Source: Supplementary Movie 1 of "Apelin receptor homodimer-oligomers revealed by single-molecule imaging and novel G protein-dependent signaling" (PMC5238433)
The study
The authors ask whether copies of the human apelin receptor (APJ), a G protein-coupled receptor, associate with one another in cultured cells, using single-molecule imaging, energy-transfer assays and mass spectrometry, and test what any association does to signalling.

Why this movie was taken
It belongs to the sensitized-emission FRET test in living Chinese hamster ovary (CHO) cells. Cells were co-transfected with APJ fused to CFP (donor) and APJ fused to Venus (acceptor); FRET between the tags requires them to be very close together. Signals were recorded with the FRET kit of a Leica TIRF system 12-24 h after transfection, with donor-only and acceptor-only cells used to correct crosstalk. Single panel in false colour on a purple background; no colour key is shown, and it is not stated whether colour gives FRET efficiency or corrected FRET intensity. No drug treatment is mentioned. Images were collected at three frames per second, but the movie shows about one every 5 s; the printed clock runs from 0 to about 1 min 51 s. Scale bar 25 µm.

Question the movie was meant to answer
Is a FRET signal present between the tagged receptors in living cells, where is it, and how does it behave over time?

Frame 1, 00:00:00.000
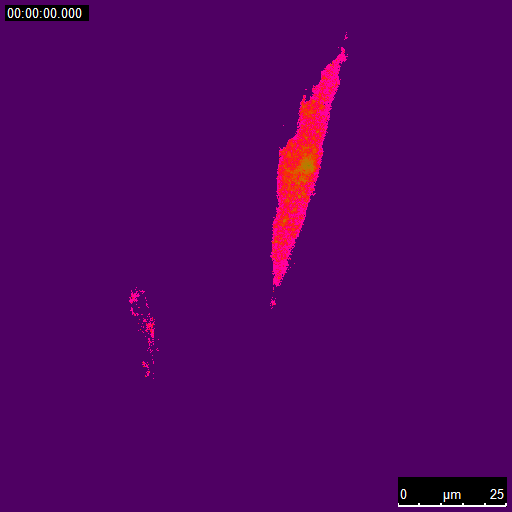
The apelin receptor, APJ, is a seven-helix receptor that sits in the plasma membrane, binds apelin and is known from other work to signal through Gi and β-arrestin (PMC6731456). These CHO cells make two versions, one carrying CFP and one Venus. Energy passes from CFP to Venus only when the tags come within about 10 nm, so corrected FRET tests whether receptor copies lie close enough to be partners. Proximity is not proof of a dimer, since overexpression can also bring tags together and give spurious FRET (PMC3810607).

With no ligand mentioned, one spindle-shaped cell, about 57 µm long, already gives FRET along almost its whole body, so receptor proximity appears to exist at rest. The signal is lower toward the margins and tapered ends and highest in a patch a few micrometres wide near mid-cell. What the patch means depends on the illumination, which is not stated. A TIRF field reaches only about 100 nm above the glass (PMC4215982), so the map would show mostly the membrane on the coverslip and the patch could be a zone of tight contact or receptor-rich membrane. With deeper illumination it could be receptor in the Golgi or endosomes, or a thicker region. No membrane rim is traced, but TIRF would not be expected to give one. A neighbouring cell shows only scattered weak patches, probably because it expresses less of one or both constructs and falls near the detection threshold.

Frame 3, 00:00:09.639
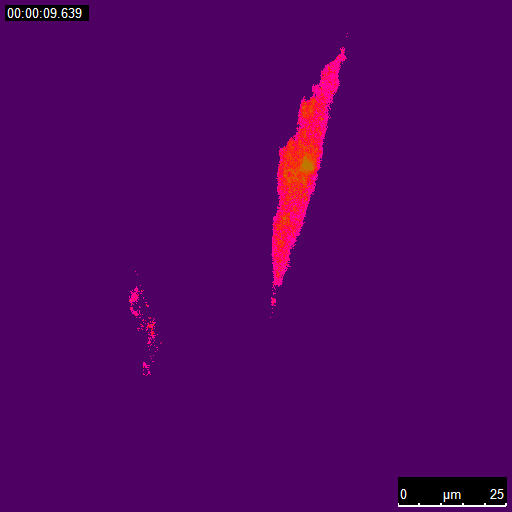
Receptor proximity holds at a steady level over these ten seconds: the spindle cell keeps FRET along the same length, with the same weaker margins, and the neighbour stays at threshold. Its patches and the fine grain inside the bright cell shift from frame to frame, but no more than noise would produce.

A steady map does not mean fixed pairs. In other work, some GPCR dimers last only from a fraction of a second to a few seconds, so receptors here could be swapping partners while the average stays constant.

The mid-cell patch also stays in place. Freely diffusing membrane receptors, at a typical 0.1 µm²/s, would wander about 2 µm in this time, so something probably maintains the patch: a Golgi or clustered endosomal store, or a thicker part of the cell. A single travelling vesicle is less likely, since it would often have moved several micrometres.

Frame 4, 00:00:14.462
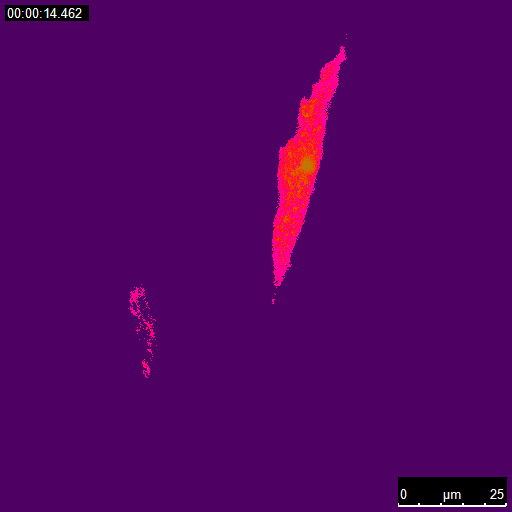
The resting APJ population is still in balance: the spindle cell shows no visible gain or loss of FRET over these five seconds, and its mid-cell patch stays put. A smaller area of raised signal on the shoulder toward the cell's upper end also persists in both frames, so the uneven distribution is not just pixel noise. That area could be a local receptor pool or a thicker, ruffled part of the cell; this map cannot tell which.

The neighbour's speckles change in detail but return at both ends and along the same strip between them. Random background would not keep that layout, which supports a real cell with weak signal hovering around the display cutoff. The same cutoff probably explains the sparser signal in the spindle cell's thin lower tip. With so little receptor-bearing membrane there, a few pixels dropping out is not evidence that the process retracted.

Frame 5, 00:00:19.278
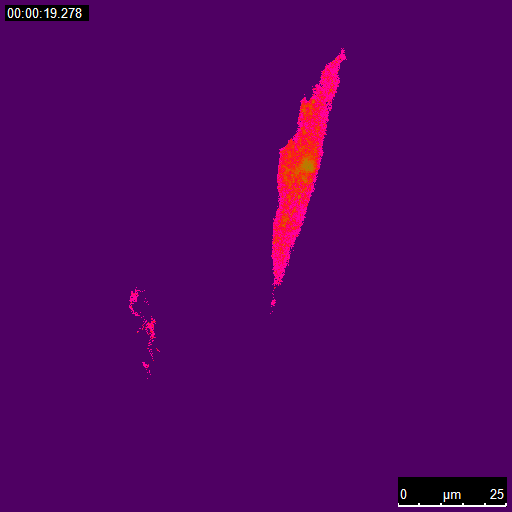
APJ proximity stays essentially unchanged in the spindle cell, whose mid-cell patch and raised shoulder both persist. The patch has now held its place for nearly 20 seconds, which fits an anchored receptor store or a thicker region better than a passing cluster.

The thin lower process gives slightly more signal than five seconds ago, with a short trail reaching a small spot beyond the main body. This supports the earlier reading that the process was there all along, with its few receptors hovering near the cutoff, rather than growing or retracting.

The neighbour moves the other way and keeps fewer patches above threshold. A general loss of FRET, such as bleaching of Venus, would show first in such a weak cell, but the steady spindle cell and its recovering tip give no support for that yet. Threshold flicker remains the likelier cause, so this is not evidence that receptor pairs are separating.

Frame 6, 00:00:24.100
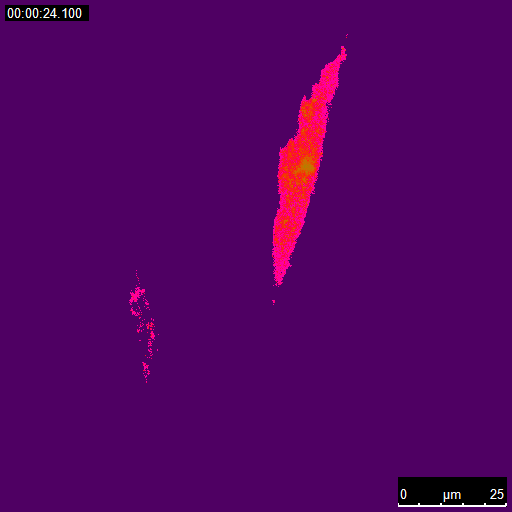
The resting APJ population remains in balance, with no visible rise or fall in FRET along the spindle cell's body and the mid-cell patch still anchored after 24 seconds. Its lower process loses the short trail seen five seconds ago but keeps the small spot beyond it, while a few pixels appear past the opposite tip. A cell extending or withdrawing a process could look similar, but such brief, sparse changes fit thin membrane hovering at the cutoff better.

The neighbour regains signal at its upper end, including a faint line about 4 µm long that probably marks a tapering process. This reversal weakens bleaching as the reason for its earlier dip. Its weak signal again partly surrounds an empty centre, as it did in the previous frame. That could mean receptor concentrated near the cell edge or around an internal compartment, but with so few pixels it is only a guess.

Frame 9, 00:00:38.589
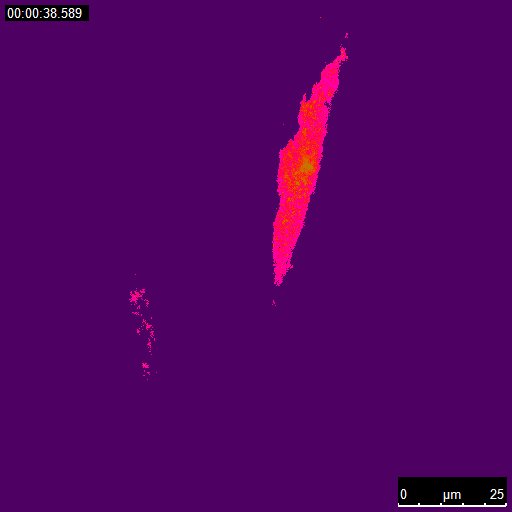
Receptor proximity keeps its layout in the spindle cell, but the signal is starting to slip. Since 24 s the body's average place on the unkeyed scale has dropped by about a tenth, more than the frame-to-frame scatter, with fewer high-signal points in the lower half. The neighbour sheds patches in small steps over the same 14 seconds, to about two thirds of its earlier area: its fine upper line shrinks to a speck and its middle and lower patches thin out. Bleaching of CFP or Venus, or slight focus drift, would fit a loss in both cells. Receptor pairs separating is possible, but with no known stimulus there is little reason to prefer it.

The mid-cell patch stays anchored, so the loss has not dispersed that receptor-rich zone. Small spots just beyond both tips of the spindle cell keep their places, which supports thin, stationary processes joined to the cell by membrane too faint to register. At 34 s a new faint spot appears about 8 µm beyond the upper tip, off the cell's axis, and is still there at 39 s. It gains signal while the cells lose it, so it may be another thin process or membrane fragment coming just above the cutoff or into focus.

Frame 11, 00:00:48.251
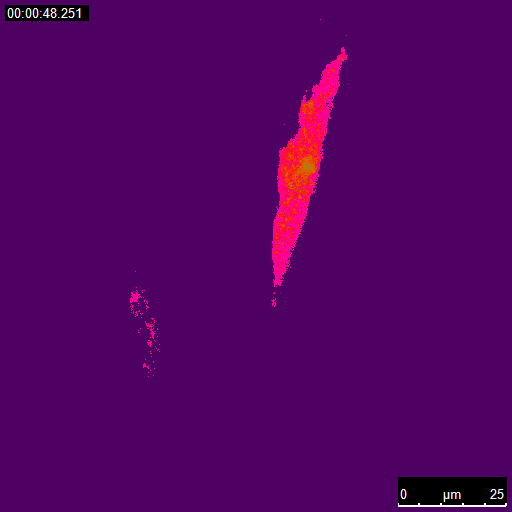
The resting APJ population partly rebounds: the spindle cell's FRET rises at 43 s and then slips back by 48 s, to a level still about a tenth below the start. The loss is therefore uneven from frame to frame but has not been reversed. Bleaching alone gives no rebound, so the short swings need another source, such as small focus or correction changes, laid over any slow loss.

The neighbour still flickers near the cutoff: its lower patch thins, but its upper patches persist. The spindle cell's lower process regains a short trail while the spot beyond its opposite tip, stronger at 43 s, shrinks to almost nothing. A whole-field change should not push the two tips in opposite directions, so chance crossing of the cutoff explains these faint sites better. The off-axis spot farther out stays in its place.

The mid-cell patch is slightly fuller than at 39 s, without moving, but only as part of the same rebound, so it gives no evidence that receptor is gathering there. The neighbour's upper patches again loosely ring an empty centre, which makes a real receptor-poor area a little more plausible.

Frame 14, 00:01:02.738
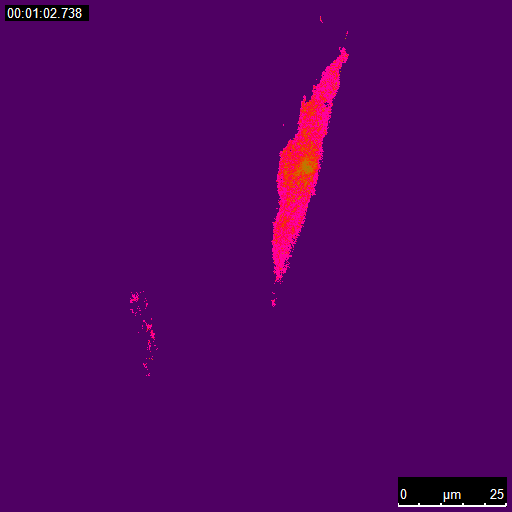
APJ proximity persists without stimulation for over a minute, but at a lower level: the spindle cell's body now averages about a fifth lower on the unkeyed scale than at 0 s, most clearly in its lower half and upper shoulder. The shoulder fades at 53 s and stays weak, a larger change than its usual grain. The mid-cell patch dips at 58 s and mostly recovers, still in place. The neighbour has lost almost half its opening area. A loss shared by two cells fits gradual bleaching or focus drift better than receptors separating in one of them.

The outline changes too. The blunt corner of the spindle cell beside the patch, on the flank facing the neighbour, has drawn in by about half a micrometre, while most other edges stay put. It may be a small local retraction or loss of contact, though fading at a dim edge could contribute.

Beyond the upper tip, the nearer spot strengthens again and the off-axis spot, about 8 µm away, grows from a point or two at 48 s into a short streak. Both stay where they were, which favours real receptor-bearing membrane over random noise. The streak includes points as high on the scale as the mid-cell patch. It strengthens while the cells fade, so uniform bleaching cannot be the only influence; a local change in focus or contact could add to it.

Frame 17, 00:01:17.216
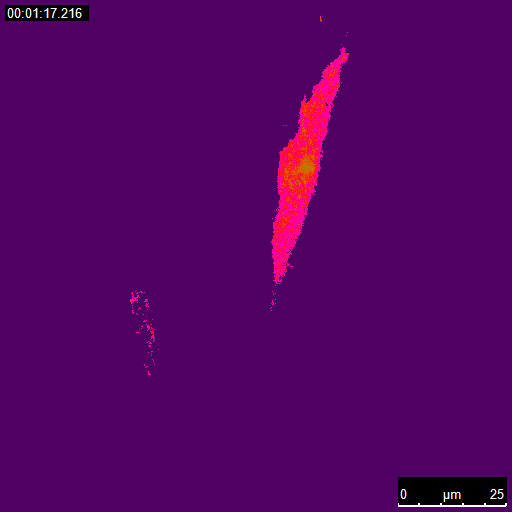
The resting APJ population pauses in its decline: the spindle cell's FRET is a little above its 1 min 3 s level and holds from 1 min 8 s to 1 min 17 s, still well below the opening level. The mid-cell patch shows no sustained rise or fall. A small high spot on the shoulder stands out at 1 min 12 s but fades five seconds later, so it is not evidence of a lasting receptor cluster.

Beyond the upper tip, the farther streak drops out at 1 min 12 s and then returns in the same place, with points as high on the scale as the mid-cell patch. Regrowth there within five seconds is unlikely, so this probably marks a fixed thin process or membrane fragment whose few signals come and go at the cutoff.

The neighbour gains signal at 1 min 8 s but falls back by 1 min 17 s to its earlier low, so the gain does not argue against a slow loss beneath the flicker. Its upper patches again ring an empty area only about 4 to 5 µm across. That is small for a CHO nucleus; a vacuole, or receptor signal from the two edges of a narrow cell end, could explain it.

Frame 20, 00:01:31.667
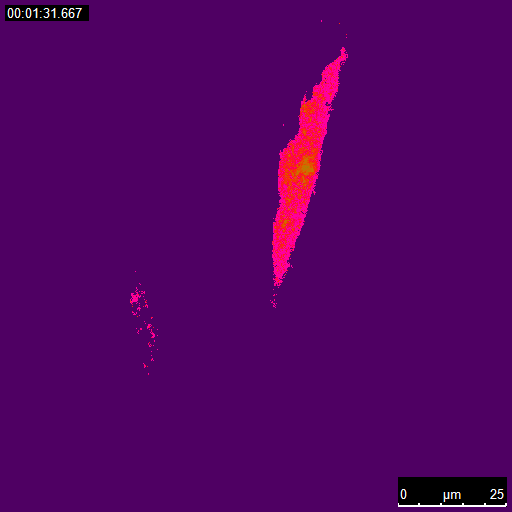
The resting APJ population keeps its pattern but not its full strength: the spindle cell dips further at 1 min 27 s and only partly recovers by 1 min 32 s, to about a fifth below its opening level on the unkeyed scale. The mid-cell patch has held position for over 90 seconds. Any exchange of receptor partners or traffic through the patch must leave its place unchanged, although the map cannot show whether either occurs.

The blunt corner beside the patch, facing the neighbour, continues to round off while the tips and most of the flanks stay put. That local pattern suggests a slow withdrawal of the cell edge or its contact, not a shift of the whole cell.

The thin membrane again hovers at the cutoff. The lower process almost vanishes at 1 min 22 s and then partly returns, while the farther streak beyond the upper tip drops out and comes back only as a point or two in the same place. A speck about 3 to 4 µm off the flank, below the shoulder, persists throughout and may be a fixed membrane fragment or a detector artefact.

The neighbour's upper patch becomes denser as its middle patches thin, so its signal is not declining uniformly, as bleaching alone would predict. The ring there is now less complete, which weakens the case for a vacuole or other distinct compartment.

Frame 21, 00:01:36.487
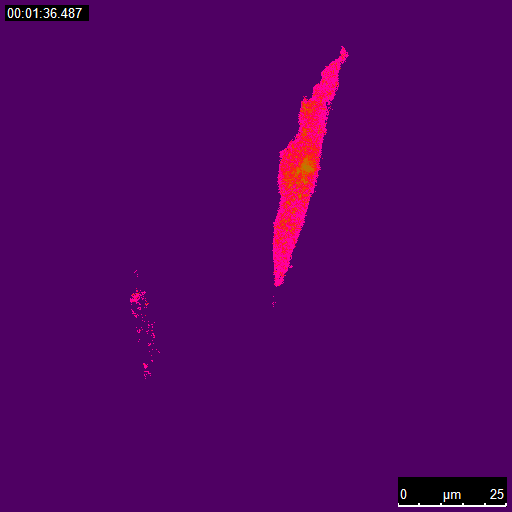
The resting APJ population keeps its layout, with the mid-cell patch in place for over 95 seconds, and the spindle cell's FRET stays near its recent reduced level. A small high spot in the lower body breaks up into scattered points, a change within the grain and not evidence of a receptor cluster dispersing.

The faintest membrane around this cell drops out together. The spots beyond the upper tip and the speck off the flank vanish, and the lower process shrinks to a few points. Simultaneous retraction at separate sites within five seconds is unlikely. A general dip is not a good explanation either: the cell body was as weak or weaker at 1 min 27 s, when the speck and spots still showed, and the neighbour gains signal now. Sites this faint each flicker in and out, so a chance coincidence is simplest. The speck's loss also makes a constantly bright detector point less likely, though it does not prove the speck was membrane.

The neighbour's lower patch recovers and its fine upper line partly returns, while its middle thins a little more. Uniform bleaching would not restore signal there, so threshold flicker is at work, but this does not rule out a slower loss beneath it. There is no sign of receptors pairing or separating.

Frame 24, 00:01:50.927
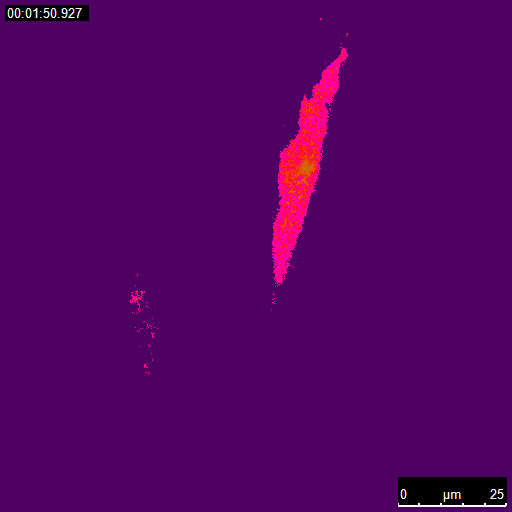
The resting APJ population ends the recording with the same layout but weaker FRET: the spindle cell reaches its lowest levels in the last two frames, more than a quarter below 0 s on the unkeyed scale. The fall is steepest across the body, while the mid-cell patch, still in place at nearly 1 min 51 s, slips only slightly. The neighbour covers about half its opening area, with its lower patch thin again, its middle almost gone and its upper patch the strongest survivor. Receptor copies remain close without a known stimulus, although the map cannot separate lasting dimers from exchanging partners or crowding. A loss in both cells fits bleaching or slow focus drift; receptors separating would need a control to show.

The blunt corner beside the patch has now drawn in by roughly 0.8 to 1 µm since the start, in a recording where the tips barely move. This is probably a small local retraction or loss of contact.

The faint sites that vanished together at 1 min 36 s return in their old places. The flank speck and both spots beyond the upper tip are back by 1 min 41 s; the nearer spot then drops out once and reappears. This supports stationary membrane flickering at the cutoff, not retraction and regrowth.

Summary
APJ is a G protein-coupled receptor. In these CHO cells, copies carrying CFP pass energy to copies carrying Venus only when the tags lie within about 10 nm. At 0 s, with no ligand mentioned, the spindle cell already shows this proximity along almost its whole body. Assuming the mid-cell patch marks the strongest signal on the unkeyed scale, signal is lower at the margins.

The layout holds for 1 min 51 s and the patch never moves. It may be tightly attached or receptor-rich membrane, Golgi or endosomal receptor, or a thicker region. Thin processes and small spots flicker around the cutoff; several vanish together at 1 min 36 s and return in place, which argues against retraction.

The strength does not hold. It drifts down from about 30 s onward, with partial rebounds at 43 s and 1 min 8 s. By the end the spindle cell's body averages about a quarter lower on the scale, the patch only about 5% lower, and the neighbour covers about half its opening area. The scale may not be linear, so these are not percentages of receptor pairs. Gradual bleaching or focus drift explains a loss in both cells more simply than receptors separating, but the movie cannot decide. The movie's legend credits membrane fluidity for the variable signal; these frames cannot test that.

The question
Partly answered. A FRET signal is present in living cells: strong in one spindle cell and near threshold in a neighbour, from 0 s. It spans the cell body and peaks mid-cell. Surface and internal receptor cannot be separated without knowing whether the illumination was TIRF. The signal persists throughout with a stable layout, frame-to-frame flicker and a slow decline (compare 0 s, 58 s and 1 min 50 s).

The signal supports close APJ copies without a known stimulus. It does not distinguish dimers, larger groups, exchanging partners or crowding, and this movie shows no donor-only, acceptor-only or unrelated-receptor control cell.

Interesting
1. The anchored mid-cell patch could be receptors pairing before export, recycling receptor, or a pool at the surface on the glass. In the study's companion TIRF movie, GFP-tagged APJ forms separate spots with a brighter group inside the cell's footprint, so a receptor-rich zone can lie at that surface. Its position is certain, its identity is not. Stated illumination, Golgi and endosome markers, a volume dye and a keyed efficiency map would test this.

2. The blunt corner of the flank beside the patch, facing the neighbour, draws in by nearly 1 µm, progressively from about 24 s to the end. Most other edges move less than 0.4 µm. It is probably local retraction or loss of contact, though fading below the cutoff could contribute. A small gap in the opposite flank near the shoulder, by contrast, opens and closes repeatedly, so it is better read as flicker. Brightfield or a membrane dye would show whether the edge moves.

3. The tiny streak beyond the upper tip is absent at first, appears at 34 s and is fullest between 1 min 3 s and 1 min 17 s, while the cells fade. Some of its points match the mid-cell patch on the scale. If it is a thin process, receptor proximity there could be high despite little membrane, which would suit an efficiency scale. Confidence is low, since ratios from few photons are noisy. Longer exposures, a membrane marker and acceptor-bleaching or lifetime FRET would test it.

